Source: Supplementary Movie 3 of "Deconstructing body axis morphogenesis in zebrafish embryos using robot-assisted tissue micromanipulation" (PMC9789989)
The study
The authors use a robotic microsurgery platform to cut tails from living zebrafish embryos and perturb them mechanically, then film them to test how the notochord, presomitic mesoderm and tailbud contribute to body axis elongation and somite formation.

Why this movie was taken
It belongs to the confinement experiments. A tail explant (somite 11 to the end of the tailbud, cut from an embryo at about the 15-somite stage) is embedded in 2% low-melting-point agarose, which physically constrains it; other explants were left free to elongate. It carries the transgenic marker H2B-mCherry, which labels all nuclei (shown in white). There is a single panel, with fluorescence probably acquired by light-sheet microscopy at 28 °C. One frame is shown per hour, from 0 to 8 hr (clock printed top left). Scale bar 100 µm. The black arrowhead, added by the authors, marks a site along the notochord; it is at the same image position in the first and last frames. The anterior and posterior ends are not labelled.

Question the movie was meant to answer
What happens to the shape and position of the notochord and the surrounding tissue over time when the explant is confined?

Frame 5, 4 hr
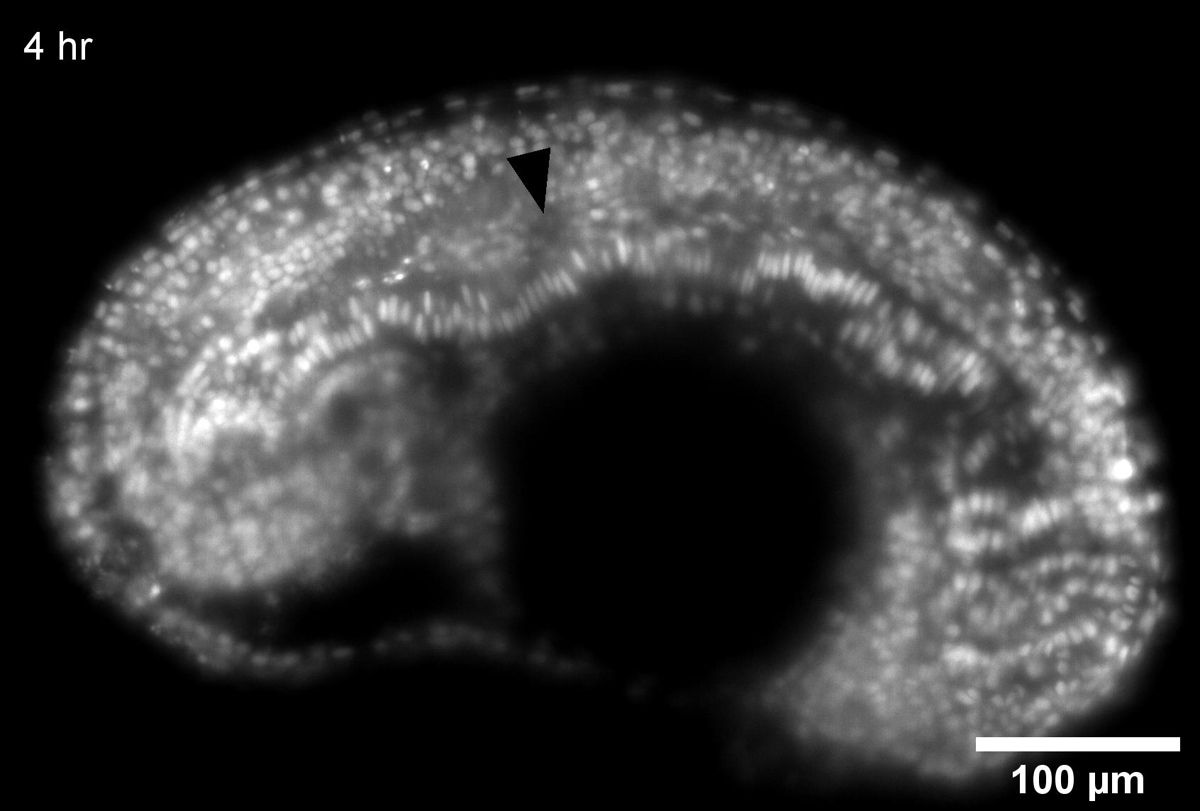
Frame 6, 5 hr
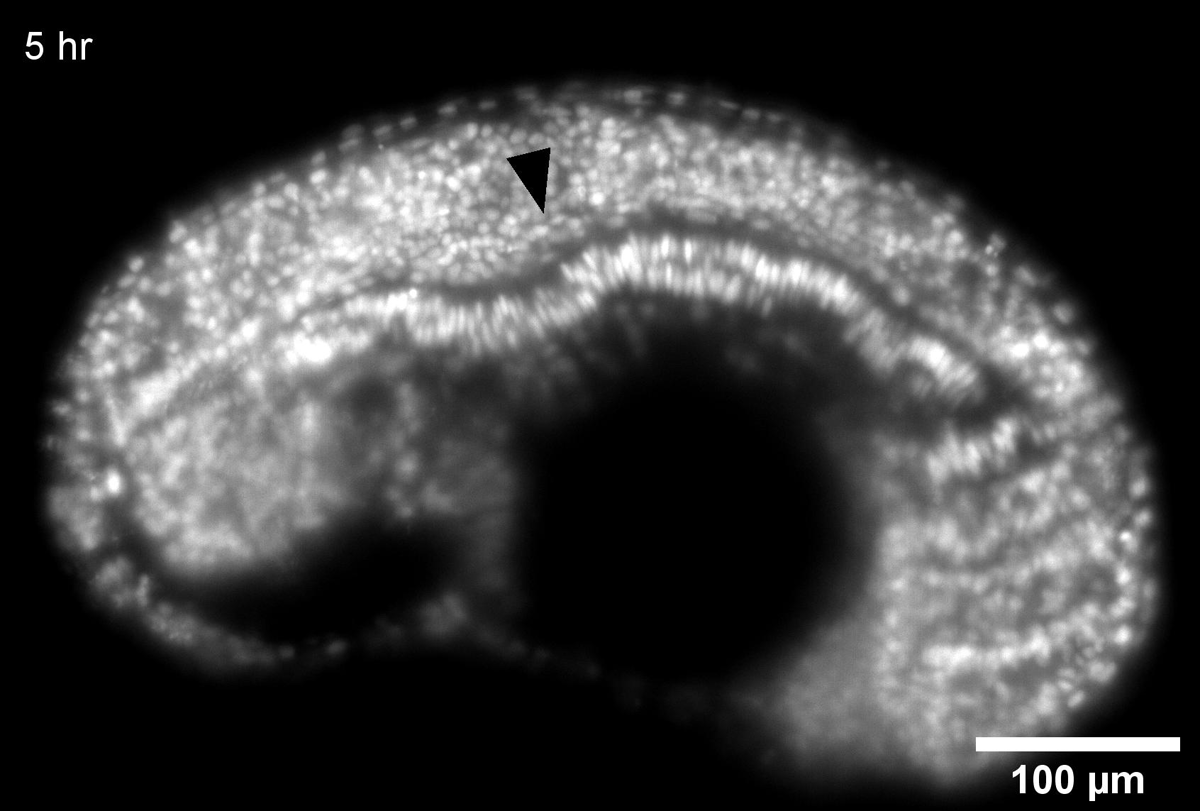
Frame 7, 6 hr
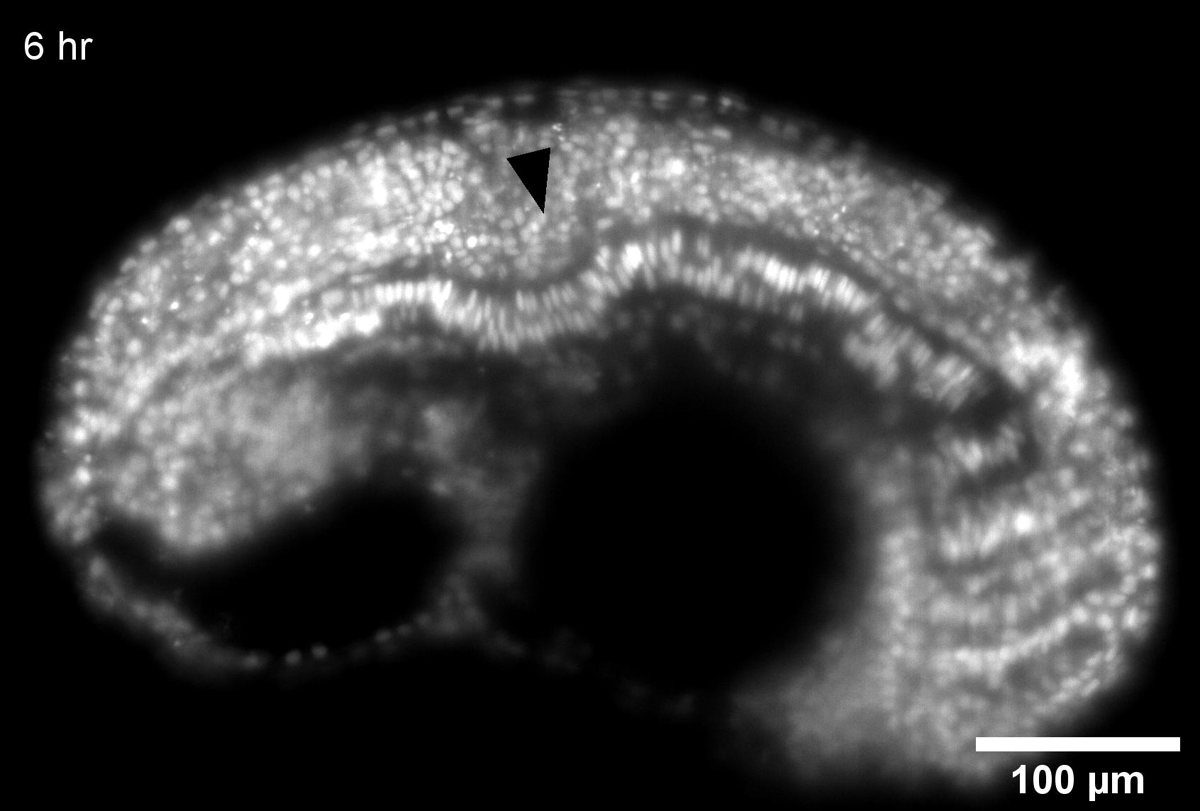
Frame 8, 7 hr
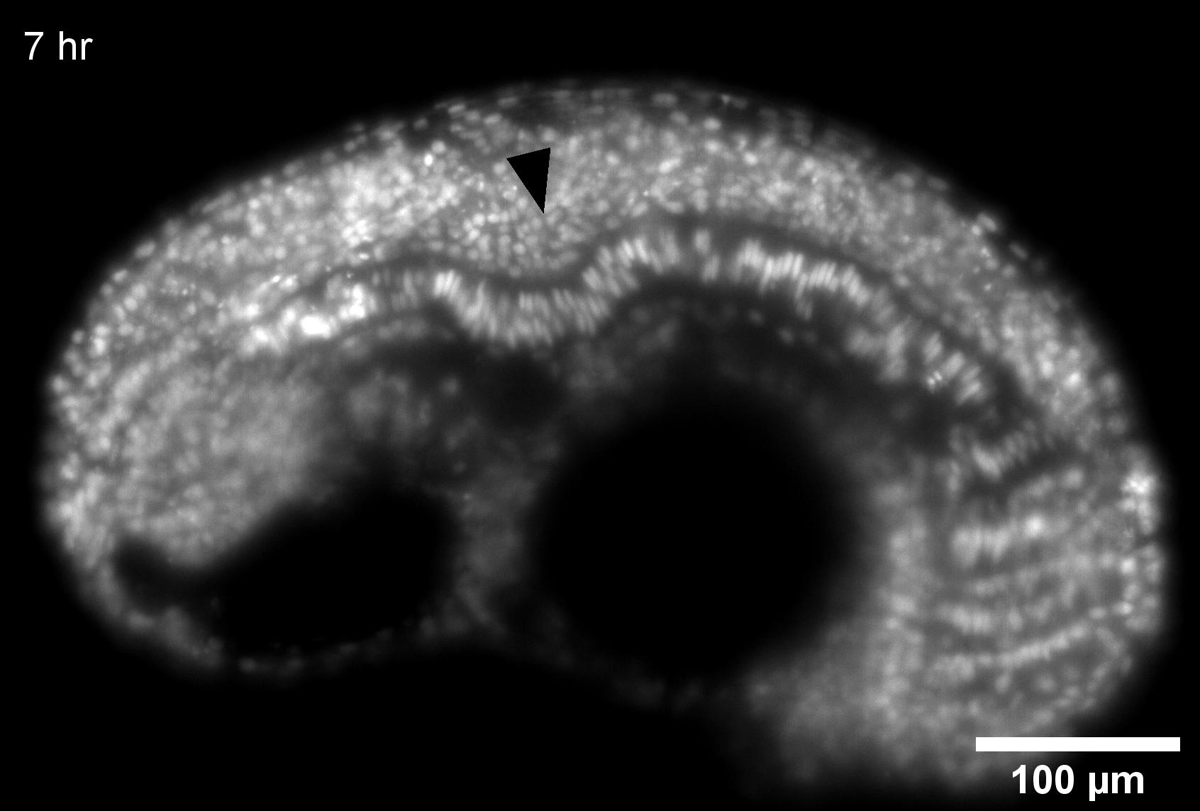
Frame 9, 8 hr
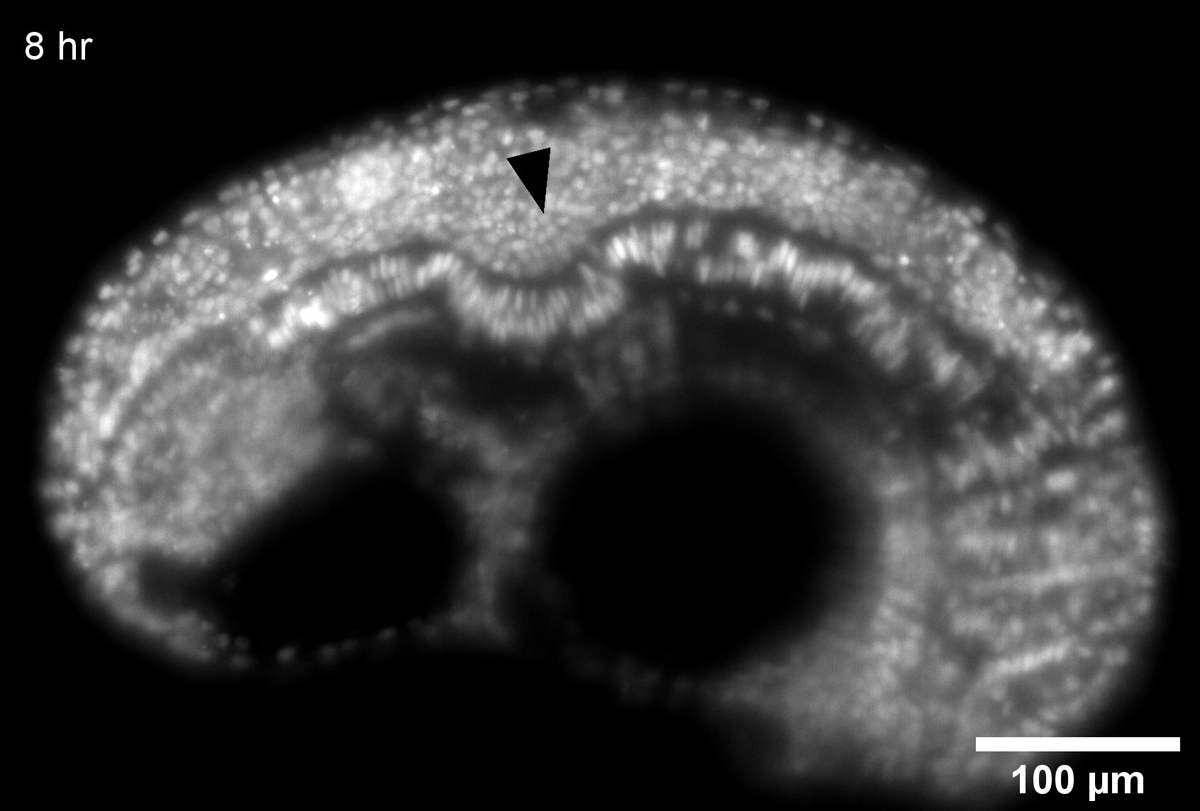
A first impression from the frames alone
A single notochord buckle forms off-crest and travels toward the anterior inside a nearly stationary explant. Seen: the dip appears on the tailbud side of the arrowhead at 4 hr. Its centre shifts about 20 to 30 µm anteriorly by 8 hr, mostly between 4 and 6 hr, while the outer outline hardly moves. The background predicts constraint but not a moving fold. Inference: either cells and fold are pushed forward together by material added posteriorly, or the fold passes through the stacked cells as a wave. These are different mechanics, and hourly nuclear sections cannot separate them.

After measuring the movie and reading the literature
Confined tail's notochord buckle creeps toward the head
In one cut zebrafish tail held in stiff gel, the rod along its back folds at one place and the fold creeps roughly 12 to 20 micrometres toward the head over four hours, which the paper that made the movie already reports and measures.

Two tests this claim would need cannot be run here: a three-dimensional midline, and tracking of cells through the fold. What follows is one fold, in one explant, in one optical plane.

A zebrafish tail explant held in 2% agarose cannot lengthen, yet its notochord does. By 4 hr a ventral dip appears in the stack of notochord nuclei, on the tailbud side of the crest, and becomes a U-shaped fold by 8 hr. The first reader saw it creep anteriorly. That is correct in direction.

With hand-placed anchors the fold centre moves 17.6 to 20 µm between 4 and 8 hr, about two thirds before 6 hr. Without anchors, 4 of 4 edge-tracing settings also move anteriorly; three give 12 to 14 µm and I discount the fourth (31 µm) because its 4 hr position disagrees with the others. In three of the four the centre steps back slightly at 5 hr before advancing, so a smooth drift is not shown. A ridge trace gave 13 µm with nothing after 5 hr. The travel is thus 12 to 20 µm, somewhat below the reader's 20 to 30. Midline arc length grows from 162 µm at 3 hr to 179 µm while its chord does not, and outline drift is small and in the direction that would hide the effect.

Neither of the two other movies opened is of an embedded explant, and neither shows such a fold in the frames sampled. Repetition cannot be tested with these files.

The best explanation is the authors': a growing rod without room buckles and is displaced by posterior growth. This movie shows the bending and lengthening; the cause is inferred. Some travel may be the fold becoming symmetric. Whether cells move with the fold is open: matching recovered an imposed shift but was ambiguous between real hourly frames, and nuclear counts showed no trend.

None of this is new. The paper states that the buckling site shifted anteriorly at 0.1 ± 0.02 µm/min in six explants, citing this very movie. My 0.05 to 0.085 µm/min is similar to somewhat slower. Fig. 2j shows the same explant, mirrored, with arrows marking the progression. Supplementary Figs 7, 9 and 10 show further buckles, a second buckle and curvature rising in six of six samples, and reviewer Figure R1 a buckle in PEG. Fig. 5c adds ventral bending after progenitor ablation, outside gel. The first reader's "not predicted by the background" holds only for the summary it was given. The finding is real, published and quantified, and scores low.

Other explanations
1. Whole-explant drift or rotation (about 3%): the outline fit is small and in the wrong direction.
2. Changing optical section as the main cause (about 12%). Against: 4 of 4 anchor-free settings and both anchored traces agree in direction, and the authors report it in n = 6. For: the 4 h frame looks different from its neighbours and the anchor-free centre steps back at 5 h. One plane cannot settle it.
3. Cells carried with the fold versus fold passing through cells: unresolved. Template matching recovered an imposed shift in 8 of 8 regions, but on real hourly pairs the best notochord peaks were mostly nearly tied with runners-up and changed sign.
4. Asymmetric growth of a largely stationary fold (about 30% as a substantial contributor, not exclusive): the midline posterior tangent point moves from 372 px at 4 h to 427 px at 8 h as the fold sharpens.
5. Local push from abnormal somites or neural tissue: not excluded and not tested; the paper places the fold at the first somite formed after embedding.

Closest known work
PMC9789989 (opened; the source, and the nearest known): same movie, same finding, same direction, 0.1 ± 0.02 µm/min in n = 6. My rate is 0.05-0.085 µm/min in the one explant. Nothing in the observation is left as new; only the untested question of cell transport through the fold remains.
PMC8327291 (opened, passages): after anterior notochord ablation, notochord cells next to the measured region move anteriorly, and progenitors resist anterior cell expansion. Related force balance, no confinement fold in the passages returned.
PMC7012607 (not opened, abstract only): dstyk vacuole loss gives spine curving, a later process.
PMC11845790 (not opened, abstract only): physical roles of posterior tissues in zebrafish elongation.

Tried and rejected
Automatic ridge trace: unreliable before 4 h; supports the direction but no travel after 5 h. Curvature-peak localisation: noise. Nuclear counts along the notochord: 14-18 peaks with no trend, too incomplete to show cell addition, and giving no support for it. Template matching: passed its control, ambiguous on real frames. Anchor-free edge: supports direction in 4 of 4 settings, against a monotonic drift in 3 of 4, one setting discounted at 4 h. Drift or rotation rejected as the cause. Seven literature searches found no other travelling notochord buckle; coverage is openly licensed papers, titles and abstracts.

